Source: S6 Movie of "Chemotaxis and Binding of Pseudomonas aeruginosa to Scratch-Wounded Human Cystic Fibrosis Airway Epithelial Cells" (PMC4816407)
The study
The authors grow human cystic fibrosis airway epithelial cells (CFBE41o-) as confluent layers on coverglasses, add the bacterium Pseudomonas aeruginosa, scratch the layer with a needle under the microscope, and film how bacteria and cells interact before and after.

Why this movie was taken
It is the acidic half of a pH comparison (pH 6 here, pH 8 in a partner movie); acidic fluid is described as characteristic of CF airways. The cells are loaded with the dye BCECF to make them visible; the bacteria are strain PAO1 expressing GFP, about 2 per cell, in MES-buffered Ringer at pH 6. Both labels are green and appear together in one greyscale panel. The caption puts the scratch after 4 min. The methods give a 20x objective, focus about 2-5 µm above the cell layer and one image every 20 s. No clock or scale bar is visible in the two frames seen. The file number matches the caption, but no label in the frames confirms the pH.

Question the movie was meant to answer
How do the bacteria move and distribute over the cell layer before and after scratching at pH 6?

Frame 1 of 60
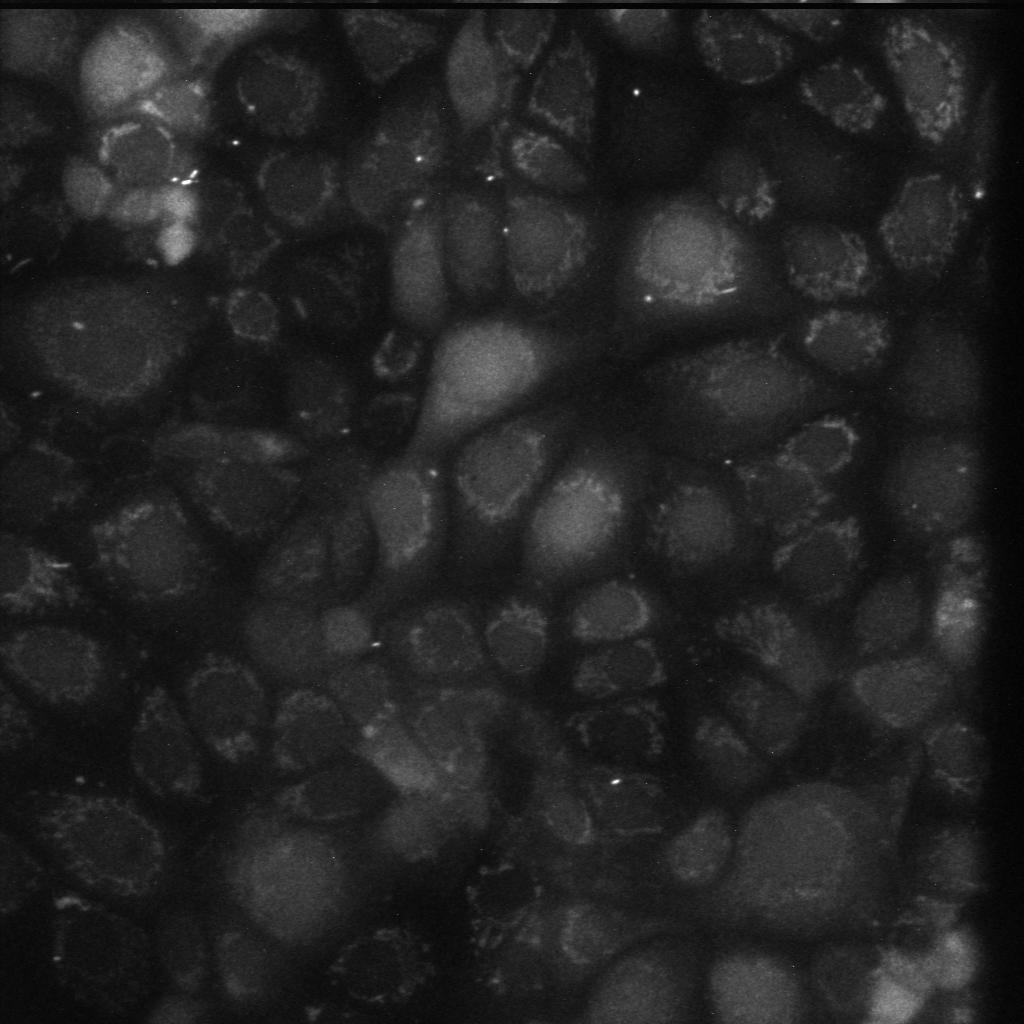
The system is a confluent layer of CF airway epithelial cells sharing acidic fluid with *P. aeruginosa*. Epithelial cells normally seal to one another through junctions, so bacteria meet mainly the apical surfaces. PAO1 swims with a single polar flagellum, steers by chemotaxis and can attach with type IV pili. The scratch will kill cells, spill their contents and expose basolateral membranes and matrix. The test is whether bacteria at pH 6 then gather at the damage or stay dispersed.

For now the layer looks largely intact. Cells retain BCECF, which esterases trap inside intact membranes, and no wound crosses the field. Brightness differs between cells, probably through uneven loading, thickness or internal pH, since BCECF dims in acid. Many cells also show a granular or thread-like perinuclear network, probably dye held in organelles such as mitochondria. A few bright, rounded clusters may be piled-up or stressed cells.

The GFP bacteria are the small, intense rods and dots, scattered singly over cells and borders, with a small group beside one bright cluster. Far fewer than two per cell are visible, so many are probably swimming outside the focal plane. One frame cannot separate swimmers from attached bacteria; this is the pre-wound baseline.

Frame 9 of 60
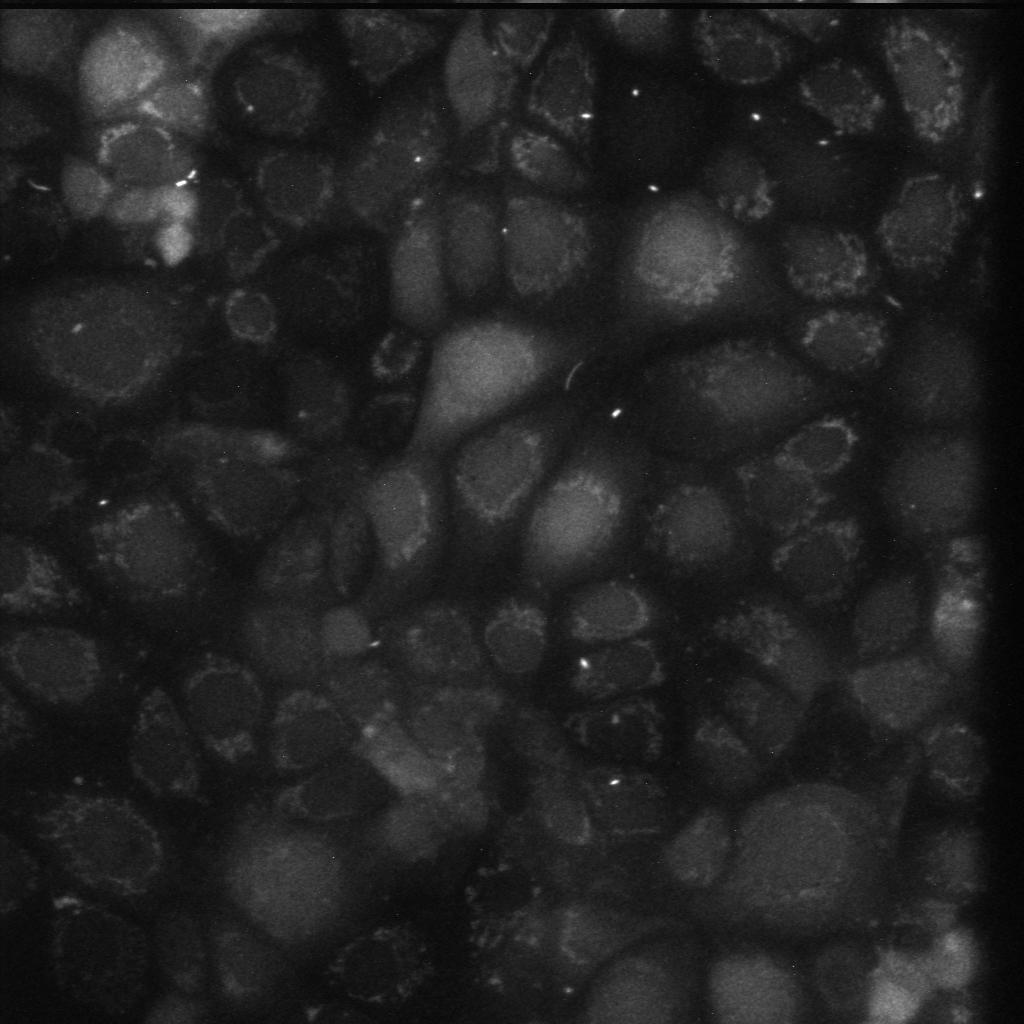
Before the scratch, the bacteria behave as two populations: a swimming majority that exchanges with the fluid above, and a few that stay put. Most GFP rods over the cells in the first frame are gone, and others have appeared at new sites. Some are drawn into short, curved streaks, probably a swimmer's path during the exposure; in other work, flagellated bacteria often curve near surfaces. At 20 s intervals, individual swimmers cannot be followed reliably.

A minority keep their positions, including two rods beside the bright, rounded cells, a rod over a large, flat cell and several single dots on cells or borders. These are probably attached, by pili or flagella, although some dots could be debris or organelles. The group beside the rounded cells starts as three rods and loses one by 1:40, so even held bacteria can leave, and that cluster is not drawing a crowd.

The epithelial cells hold their shape, neighbours and BCECF, with no sign of injury. With no wound yet, nothing visible concentrates the bacteria, consistent with largely undirected swimming.

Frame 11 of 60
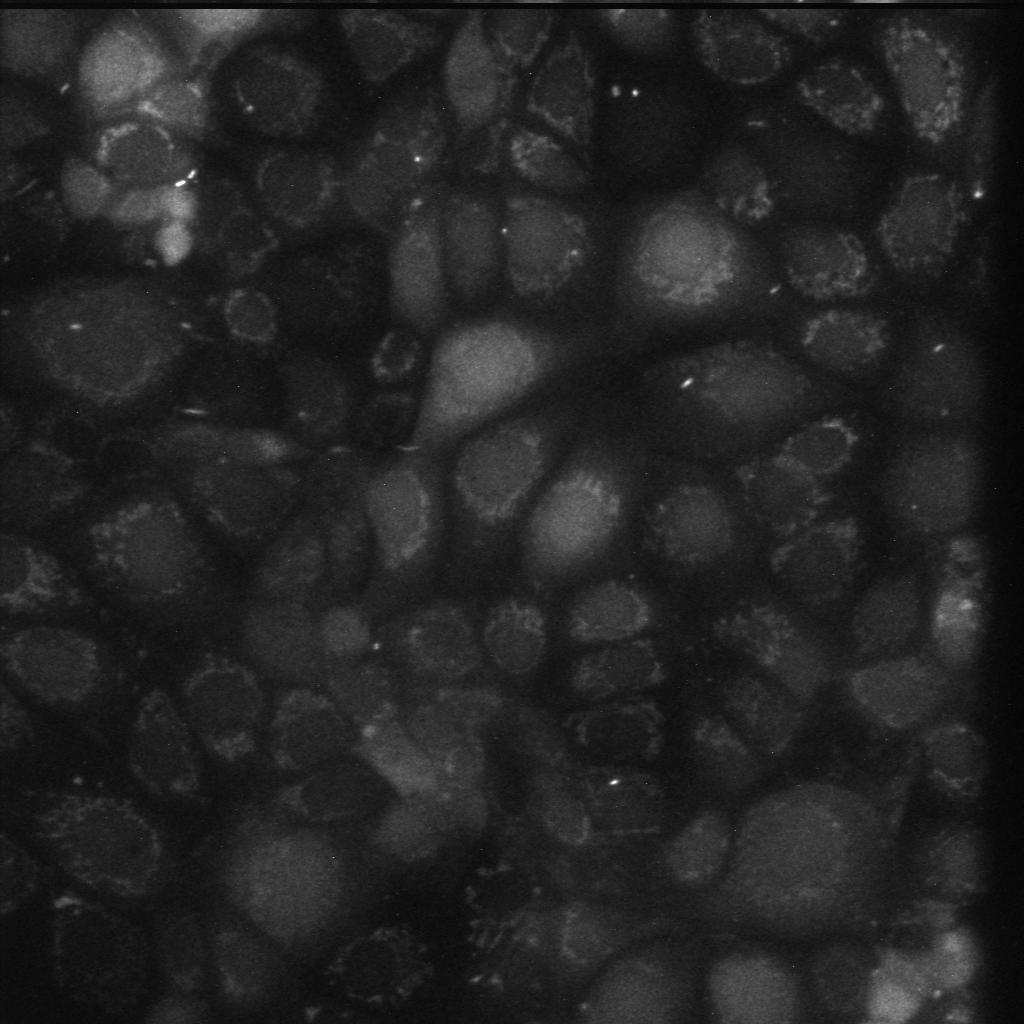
The bacteria are still in their pre-wound state: most swim through the layer's near-surface fluid, and a small subset is held at the cells. Over these 40 s, most of the scattered GFP rods are replaced by others at new sites, some as short streaks, with no cell or border favoured.

The held subset shows some detail. The group beside the rounded cells and several single bacteria stay in place, while a rod over a large, flat cell keeps its position but changes its angle. It is probably anchored at one point, perhaps by its polar flagellum or pili, and free to pivot. Another bright rod appears at successive nearby sites, less than a cell width apart. If it is one bacterium, it is moving far slower than a free swimmer, perhaps lingering near the surface, but separate visitors could look the same.

The epithelial cells keep their BCECF, shape and contacts, so no damage cue is evident yet.

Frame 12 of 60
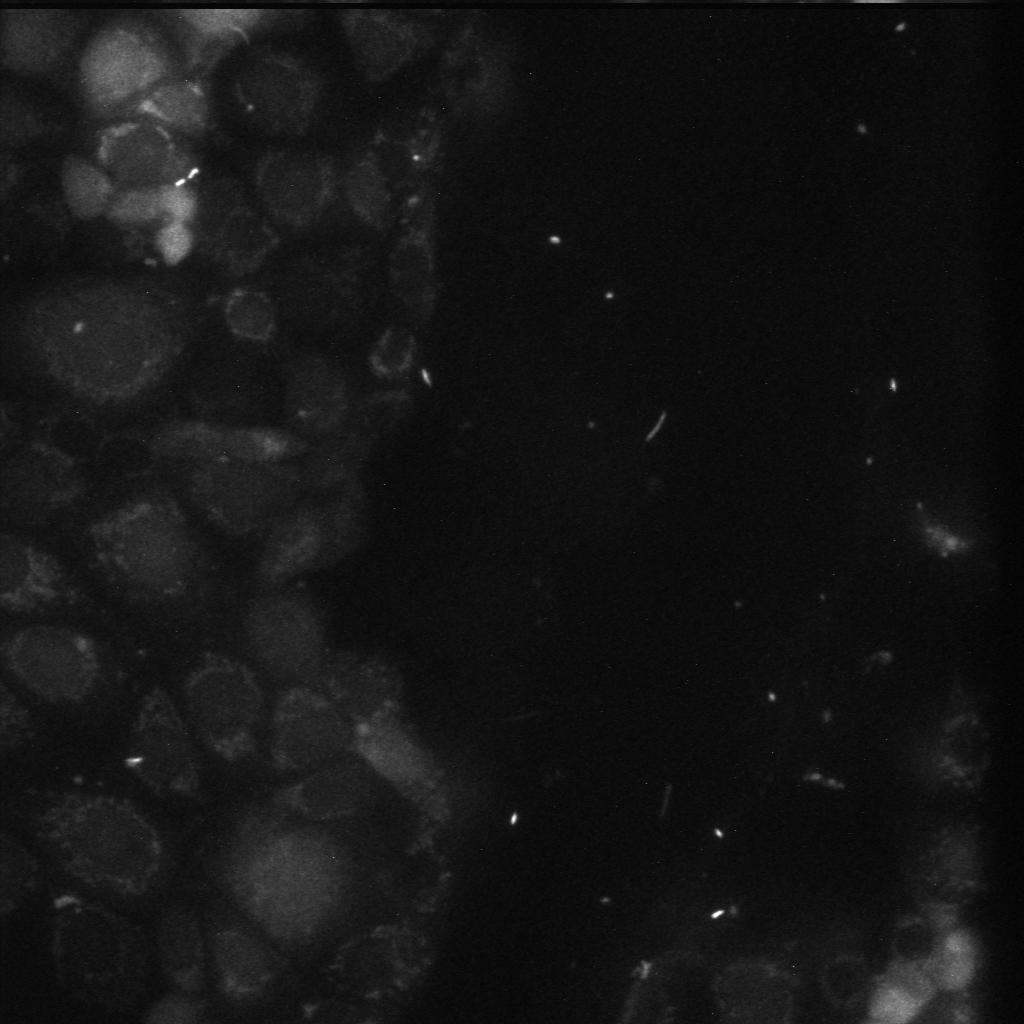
The scratch has torn away a broad strip of epithelium, exposing the substrate and cut cell edges between this frame and the last. Most of the central and right-hand cells are gone, with a few fragments left in the gap, while the cells farther left keep their positions and BCECF. Several cells at the margin remain but have lost their diffuse cytosolic dye, leaving a faint perinuclear network. Their membranes were probably breached, so soluble contents, potentially including nutrients and attractants, would leak into the fluid.

GFP bacteria lie scattered through the gap as single rods, dots and a few streaks, the streaks suggesting that some are swimming there. They form no crowd on the cut edge or fragments, and the needle's stirring could have carried some in. At most 20 s after wounding, this is a starting distribution, not evidence for or against chemotaxis. The group beside the rounded cells has stayed, as has the rod over the large, flat cell, supporting attachment firm enough to survive the disturbance.

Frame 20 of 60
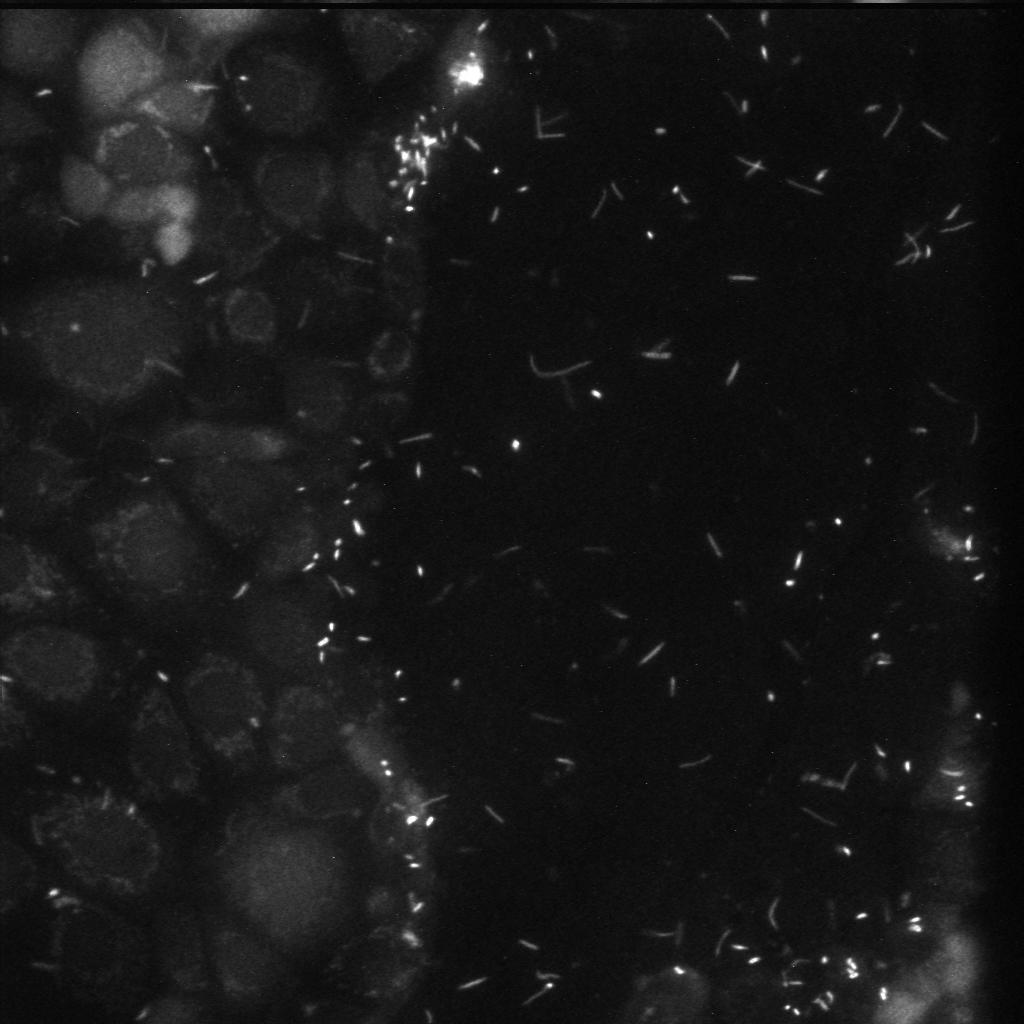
Within 20 to 40 s of wounding, *P. aeruginosa* starts gathering at damaged cells, most likely by chemotaxis toward material leaking from them, and by 6:20 the number in focus has risen more than threefold. Many have probably swum down from the fluid above, and streaks across the gap show that they are still swimming.

Bacteria reach a tapered margin cell that lost its BCECF in the scratch, and a small glowing patch appears among them and keeps growing. Packed bacteria, or a label collecting inside the opened cell, could explain it. On the permeabilised neighbour, rods build up into dots and clumps, so some are probably binding exposed membranes or matrix; in other work *P. aeruginosa* binds necrotic cells (PMC5158079).

Other crowds are looser. At the far end of the margin one forms by 4:40, thins by 5:40 and refills by 6:20, while one on a stranded fragment peaks near 5:20 and then scatters, so bacteria come and go. At the end of the interval more bacteria also pass over intact cells, but none crowd there: the damage determines where they stay.

The pair beside the rounded cells leaves within about 80 s of the scratch, so that attachment was reversible. The epithelial margin has not visibly advanced.

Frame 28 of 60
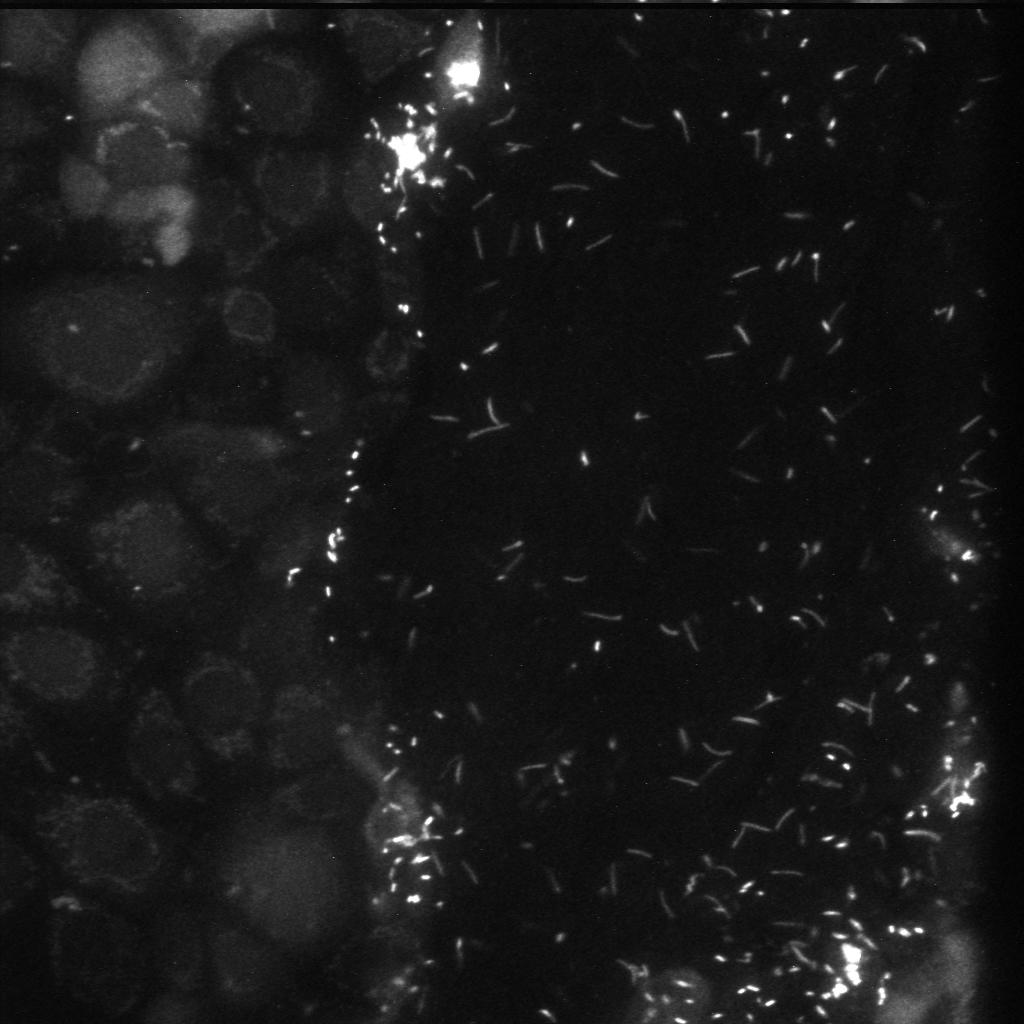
*P. aeruginosa* reaches its peak near the wound in this interval, and recruitment on the damaged cells turns into dense local crowds. Swimmers in the gap roughly double by 7:00 and then level off, suggesting continued supply from the fluid. Division is far too slow to explain this rise in under three minutes.

The influx briefly covers the surviving epithelium too: at about 6:40 to 7:00 bacteria over intact cells are several times more numerous than before the scratch, then fall back by 9:00 while the wound stays crowded. What is specific to damage is therefore retention, not the first arrival.

On the permeabilised cell beside the tapered one, separate rods merge into a compact clump that persists with swimmers around it. Exposed membrane or matrix, or other bacteria, would hold them there; pili need not be responsible, since a pilus-less mutant of another strain also crowds at wounds in this study. Bacteria also build up at the far end of the margin, on the fragments across the gap and, less densely, midway along the cut edge.

The body in the tapered cell grows intensely bright and the rest of that cell begins to glow, which single rods on its surface would not produce. The epithelial margin still has not visibly advanced.

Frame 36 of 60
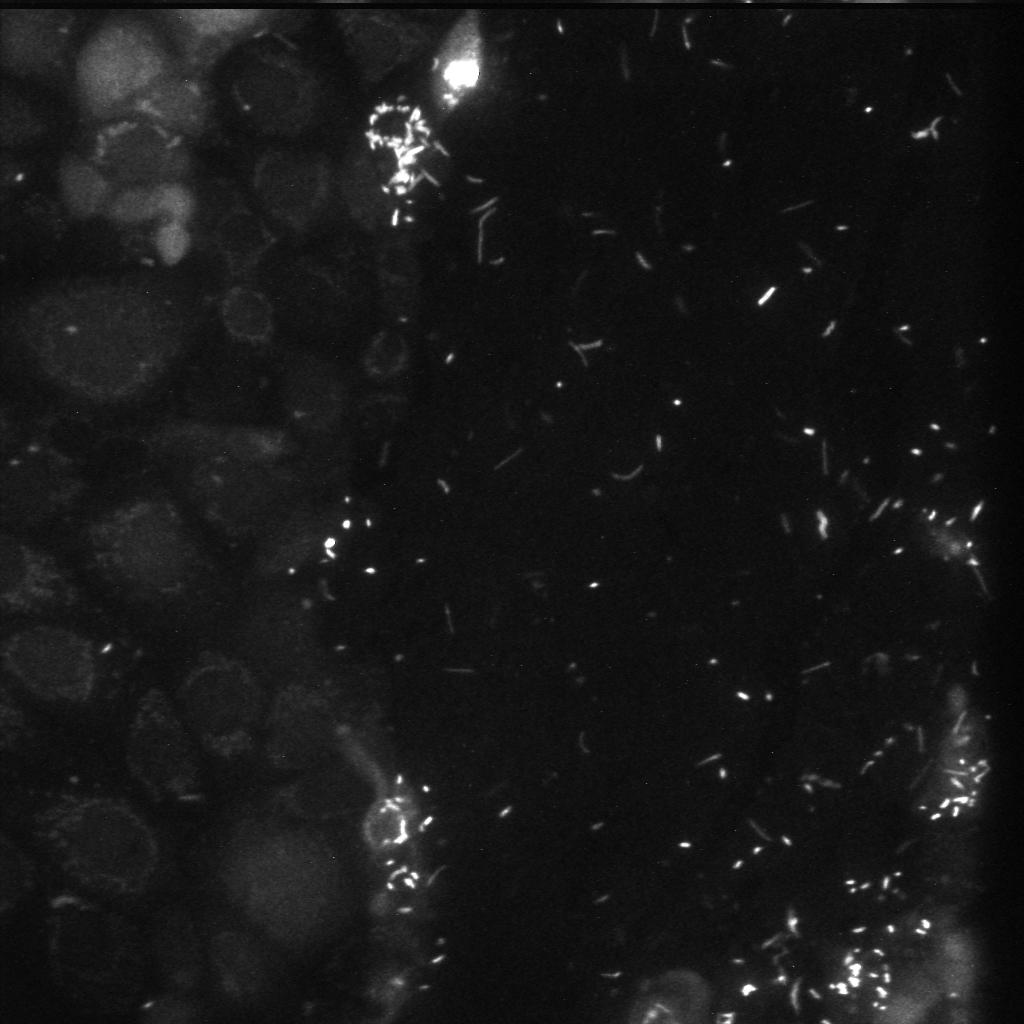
Eight minutes after wounding, *P. aeruginosa* shifts from recruitment towards retention: swimmers in the gap fall by about a third from 9:00 to 11:40, while many bacteria stay on the damaged cells. The crowd on the lower fragments and the thin row midway along the cut edge also shrink. Since the attached crowds do not grow to match, capture alone cannot explain the loss. Leaked attractant is probably diluting or being consumed, so bacteria disperse back into the fluid.

Beside the dense clump on the permeabilised cell, bacteria complete a ring around a dark, rounded body. Part of this ring is already present at 9:00; it closes over about a minute, and its centre stays empty while the clump next to it thins. The cell remnant therefore offers a binding surface. The body lies nearly its own width from where that cell's nuclear outline showed just after the scratch, so a membrane bleb is as likely as a displaced nucleus.

At the far end of the margin, bacteria outline another rounded body whose own rim and interior slowly brighten. The body in the tapered cell also brightens, so a label is probably entering opened cells and collecting in nuclei, separately from the bacteria around them.

Intact cells remain sparsely occupied, and the margin has not advanced.

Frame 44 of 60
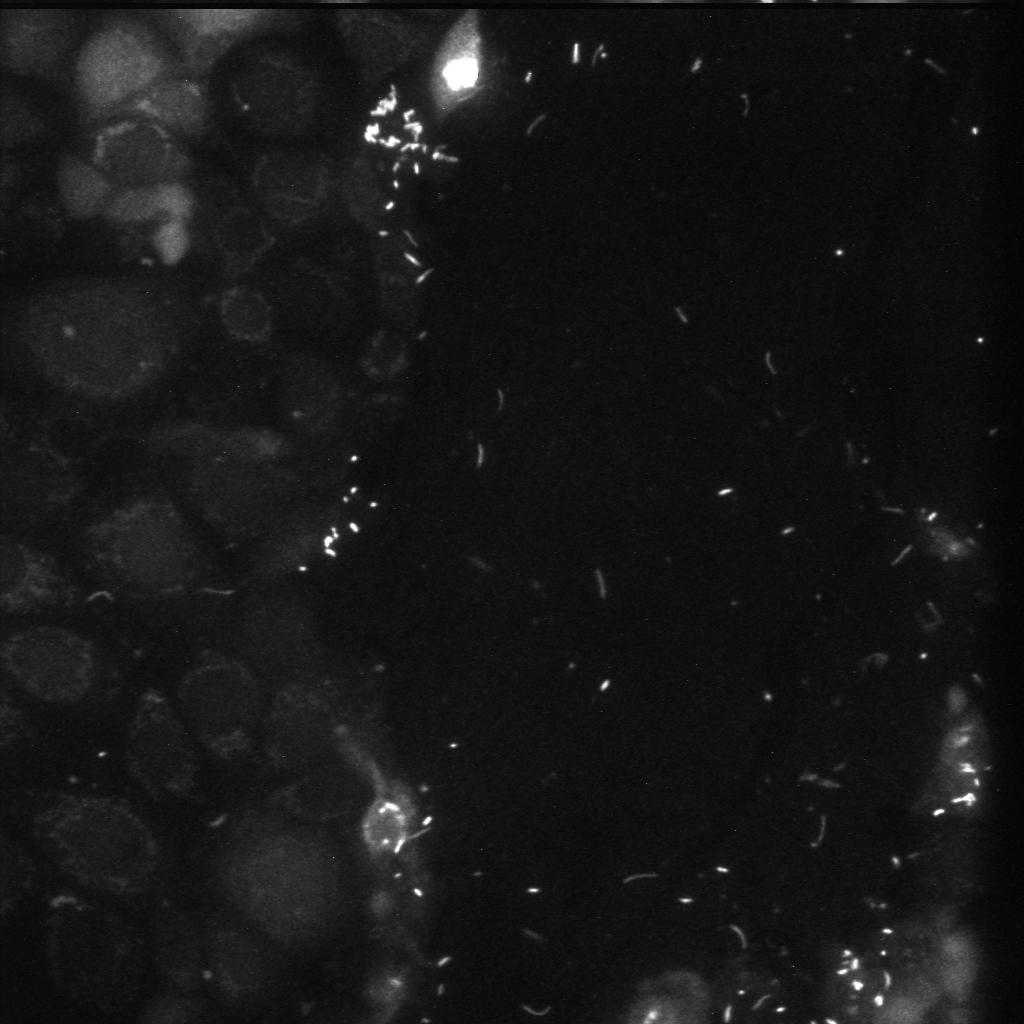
About eleven minutes after wounding, *P. aeruginosa* is dispersing from the wound faster than new cells arrive, leaving a shrinking set on damaged cells. Swimmers in the gap fall by more than half over these 160 s, and crowds at the far end of the margin and on the lower fragments lose members too. Fading attractant with reversible attachment would explain both losses. Loss of motility would not, since the remaining bacteria still leave streaks; nor would bleaching or focus drift, since individual bacteria stay as bright as before and the surviving cells dim only slightly.

On the permeabilised margin cell, the ring around the dark body persists: its centre stays empty throughout while rods in the ring shift and exchange. The clump beside it is what changes, loosening and re-forming between frames and ending much smaller, with some bacteria strung along the cut edge. A stable surface with a turning-over coat of bacteria fits this better than bacteria glued to one another.

At the far end of the margin, a few bacteria still outline the rounded body, which keeps brightening although its crowd has thinned, so that glow is not simply a count of attached bacteria. The small row midway along the edge persists despite turnover. Intact cells receive only passing swimmers, and the margin has not advanced.

